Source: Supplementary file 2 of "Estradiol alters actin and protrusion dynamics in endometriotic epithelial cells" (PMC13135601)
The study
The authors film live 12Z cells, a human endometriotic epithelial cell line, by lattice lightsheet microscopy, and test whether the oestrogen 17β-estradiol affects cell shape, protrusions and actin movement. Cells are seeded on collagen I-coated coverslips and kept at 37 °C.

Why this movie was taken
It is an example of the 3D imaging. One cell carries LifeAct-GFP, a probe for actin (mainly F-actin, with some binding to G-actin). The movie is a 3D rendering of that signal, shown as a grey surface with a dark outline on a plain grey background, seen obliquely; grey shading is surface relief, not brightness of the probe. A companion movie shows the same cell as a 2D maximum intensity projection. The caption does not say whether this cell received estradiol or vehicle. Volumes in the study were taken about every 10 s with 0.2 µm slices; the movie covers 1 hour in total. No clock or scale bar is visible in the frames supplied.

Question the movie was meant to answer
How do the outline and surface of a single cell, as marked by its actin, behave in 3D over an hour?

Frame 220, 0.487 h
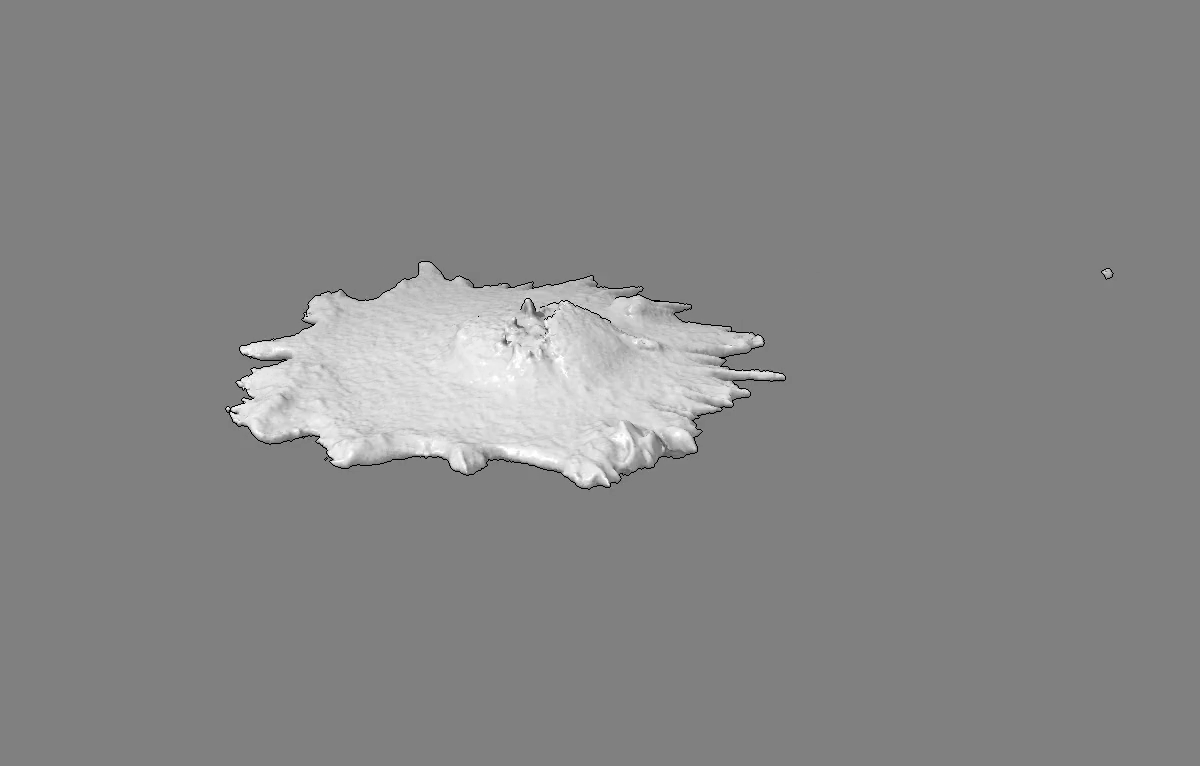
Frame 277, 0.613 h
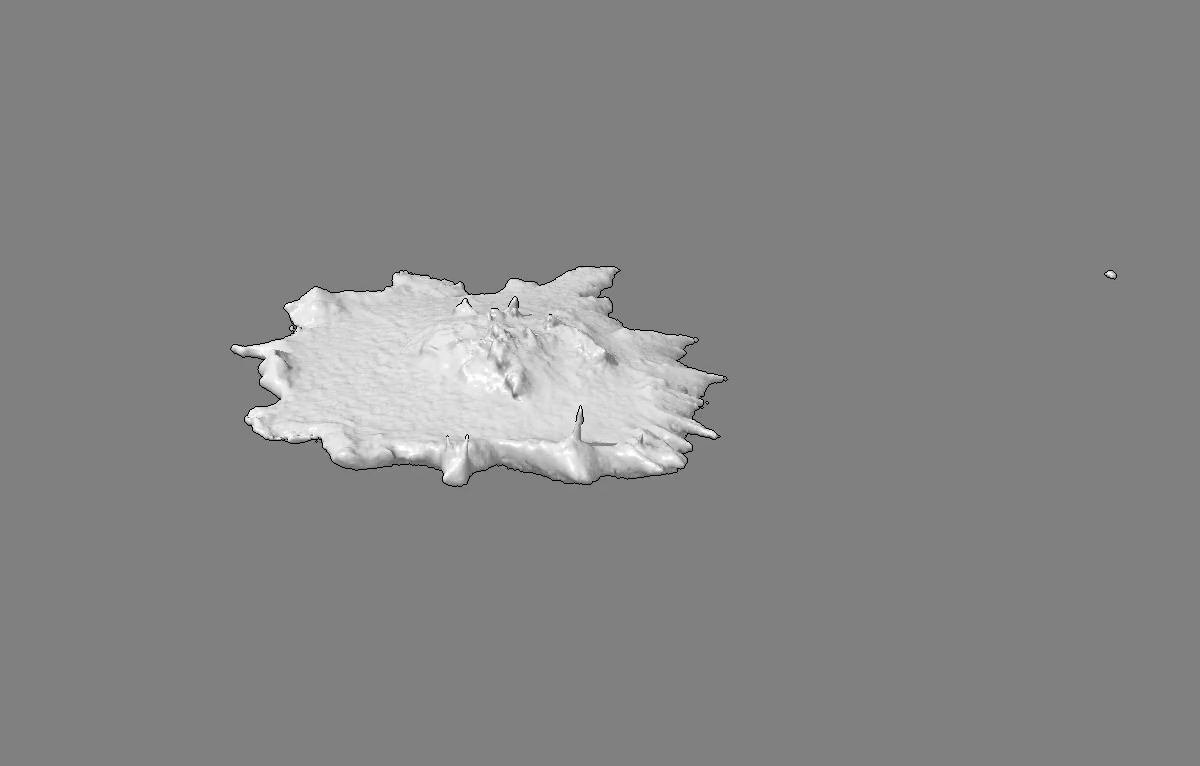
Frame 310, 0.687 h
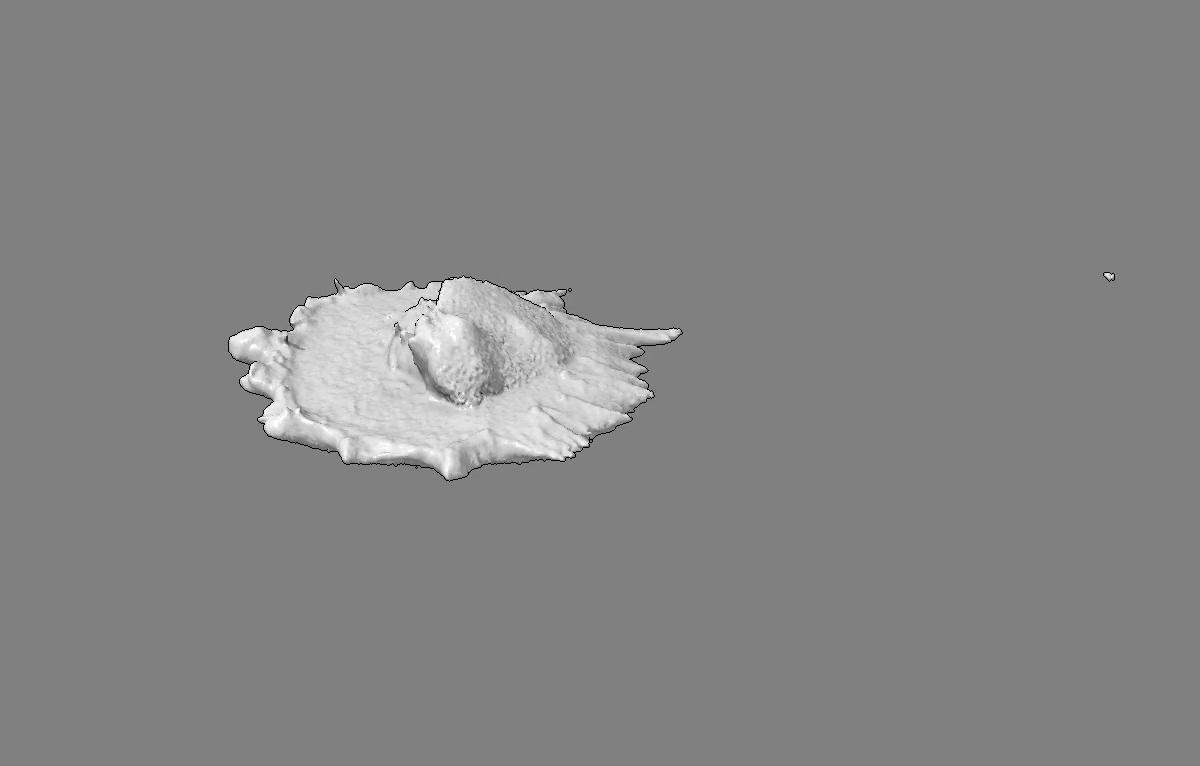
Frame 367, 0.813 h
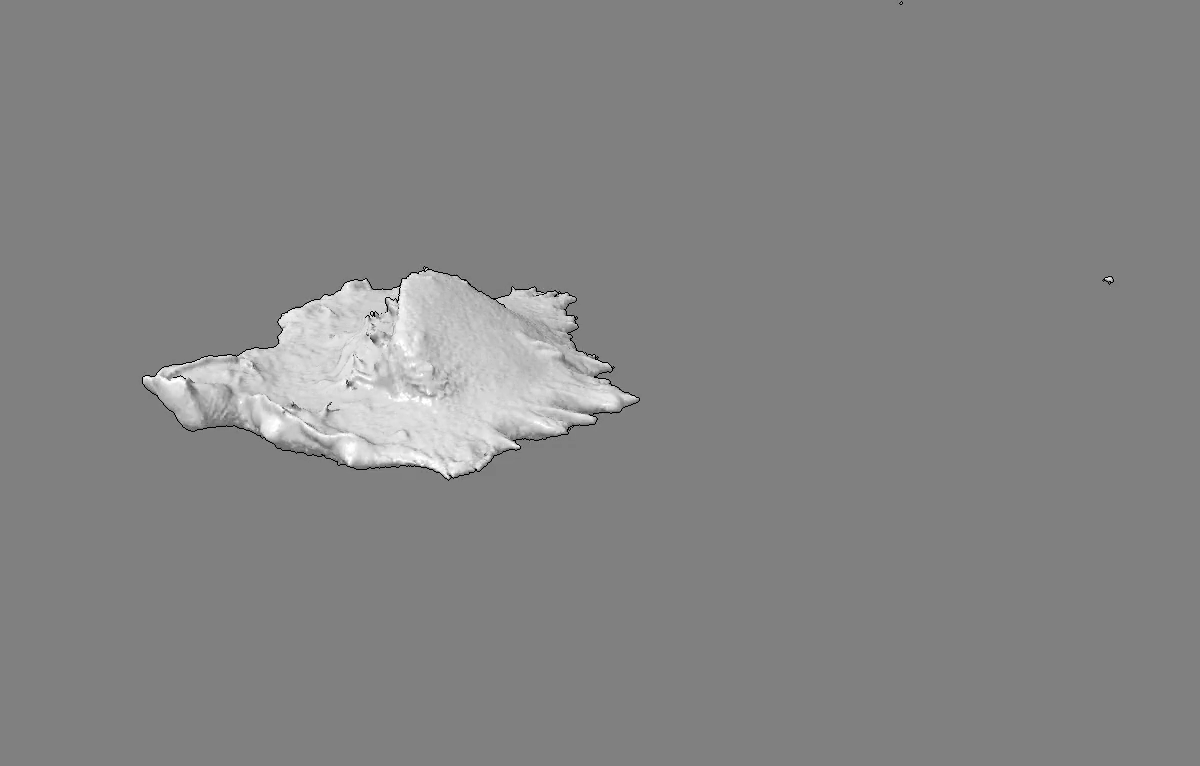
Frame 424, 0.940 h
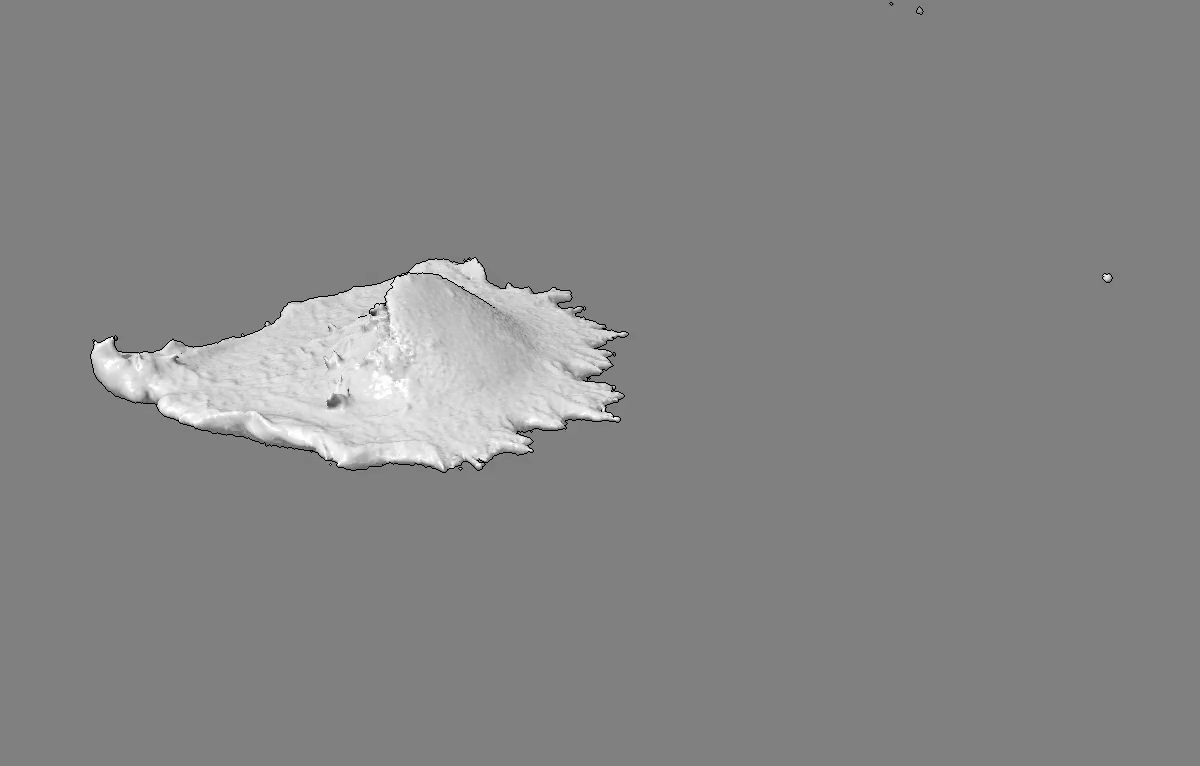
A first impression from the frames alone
A tall, granular, overhanging dome rises as the cell compacts and sinks as it respreads. Seen: a curled fragment on the broken summit becomes a closed dome beside the crest by about frame 309, looks undercut at its base near frames 322-335, and is reduced by frame 361-367. It peaks close to the minimum footprint. Its texture is granular while the crest behind it is smooth. It lasts many minutes, much longer than the usual expansion of a single bleb. The notes report companion LifeAct brightening around the nucleus and a narrower nuclear oval. Inference: loss of spread area may release the nucleus from flattening and raise it, while a transient perinuclear actin increase makes its surface visible. A threshold effect alone is also possible.

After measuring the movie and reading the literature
Bump over nucleus closes as cell shrinks
In one cell that pulled in its edges once, the rendered surface over the nucleus closed from a ragged, half-open hump into a rounded dome for about six minutes, and much of that change looks like the rendering cut-off catching a dim surface rather than proven growth in height.

The tests that would decide this finding could not be run: the volumes are not supplied, so the surface cannot be redrawn at other thresholds, and the nucleus, membrane and calcium were not labelled. What follows concerns one event in one cell.

The dome is there. A curled flap on the summit becomes a lobe and then a closed dome at about frames 308-342, with a remnant by 354-360. The footprint is smallest at frame 342. The companion 2D movie matches frame for frame, so the 3D movie runs for about 75 min and the companion ends at 3D frame 360. One affine map between them puts the dome on the near half of the nuclear oval, beside a bright juxtanuclear actin mass.

The cause is unsettled. The hand-drawn oval narrows from 190-224 to 144-163 square micrometres in most readings, though frame 330 reads 192, and LifeAct over it brightens. This fits known coupling of nuclear and cell area on de-adhesion. But height does not follow the footprint closely. The crest steps up about 2.6 micrometres between frames 296 and 304, when the footprint changes by 3%; it gains only about 0.8 more while the footprint falls a further 11%. A step like that is what a surface closing over a gap would give (inference). Ragged holes before and after, and two later small lobes without a new compaction, point the same way. By hand, the crest was already 8-9 micrometres high early on, when the cell was most spread.

Three parts of the finding fail or weaken. The mound hardly sinks on respreading: about 0.6 micrometre for a 25% regrowth, although the two are inversely related (r=-0.66). The overhang is not shown, since the dark patch looks like a cast shadow. The perinuclear brightening does not fade within the 2D movie, unlike a calcium actin reset.

I hold a small real change exaggerated by surface closure at about 50% and closure alone at about 32%. Nuclear release followed by re-flattening is unlikely as stated.

All five figures and both movies of the paper were examined. Fig 2f shows this cell only at 0-12 min; none of the figures plots height or the nucleus. The Discussion notes that many imaged cells lost area, perhaps from light or electroporation. What is left as new is small: a mound that keeps its height after partial respreading, seen once, with an unlabelled nucleus.

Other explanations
(a) Threshold closure only (about 32%). For: the step in height at 296-304 with 3% footprint change, flaps and holes, recurring lobes. Against: oval narrowing and the slow 0.8 um gain, both near measurement error.
(b) Mainly nuclear release, then re-flattening on respreading, as first proposed (about 6%). For: falling oval and cell area; crest rise declines slightly as footprint regrows (r=-0.66). Against: only about 0.6 um is lost for a 25% regrowth; crest was high when the cell was most spread; nucleus not labelled.
(c) Raised juxtanuclear actin or cytoplasm rather than nucleus (about 10%). For: a saturated patch appears at about 285-296 and maps to the dome's front base. Against: it persists (>=250 px: 868 at 280, 2490 at 312, 2418 at 360) when the dome is nearly gone.
(d) Calcium-driven perinuclear actin pulse (about 1%). Against: one-sided, gradual, still present after more than 12 min; CaAR reverses in about 2 min. Calcium not measured.
(e) Bleb (about 1%). Against: many minutes, seated on the nuclear oval, begins as a flap.
Summed MIP falls from 11.25M (280) to 9.6M (336), so the brightening may be signal concentrated in less area rather than new actin.

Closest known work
Nearest, opened: PMC4177564: in mesenchymal stem cells, cell and nuclear projected area stay coupled, including during trypsin de-adhesion, and nuclei round within minutes without volume change. Same: nuclear outline narrows as cell area falls over minutes. Differs: enzyme-driven, dye-labelled nuclei, many cells. Left as new: only a partial, apparently spontaneous compaction in one 12Z cell, with an unlabelled nucleus and little height loss on respreading.
PMC8730821 (opened): review; nuclear height depends on spreading area, rounded nuclei wrinkle, shape can be retained after the boundary stops moving.
PMC10165398 (opened): HeLa rounding after Accutase over 15 min; full detachment.
PMC5140269 (opened): calcium actin reset; differs in time course.
PMC10576810 (abstract only): disrupted actin cap goes with rounder, taller nuclei.

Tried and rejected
Equal-length time matching of the two movies: rejected (detrended r=-0.11). Opposite handedness: cost 0.27 against 0.11. Changing display threshold: best-matching MIP level stays near 20-40 with no trend. Calcium pulse: wrong duration. Automated crest detection fails at 280-290 (catches spikes or far rim), so those points are not used. Nuclear volume not computed: height and oval too uncertain. First registration script returned nothing and was rerun.

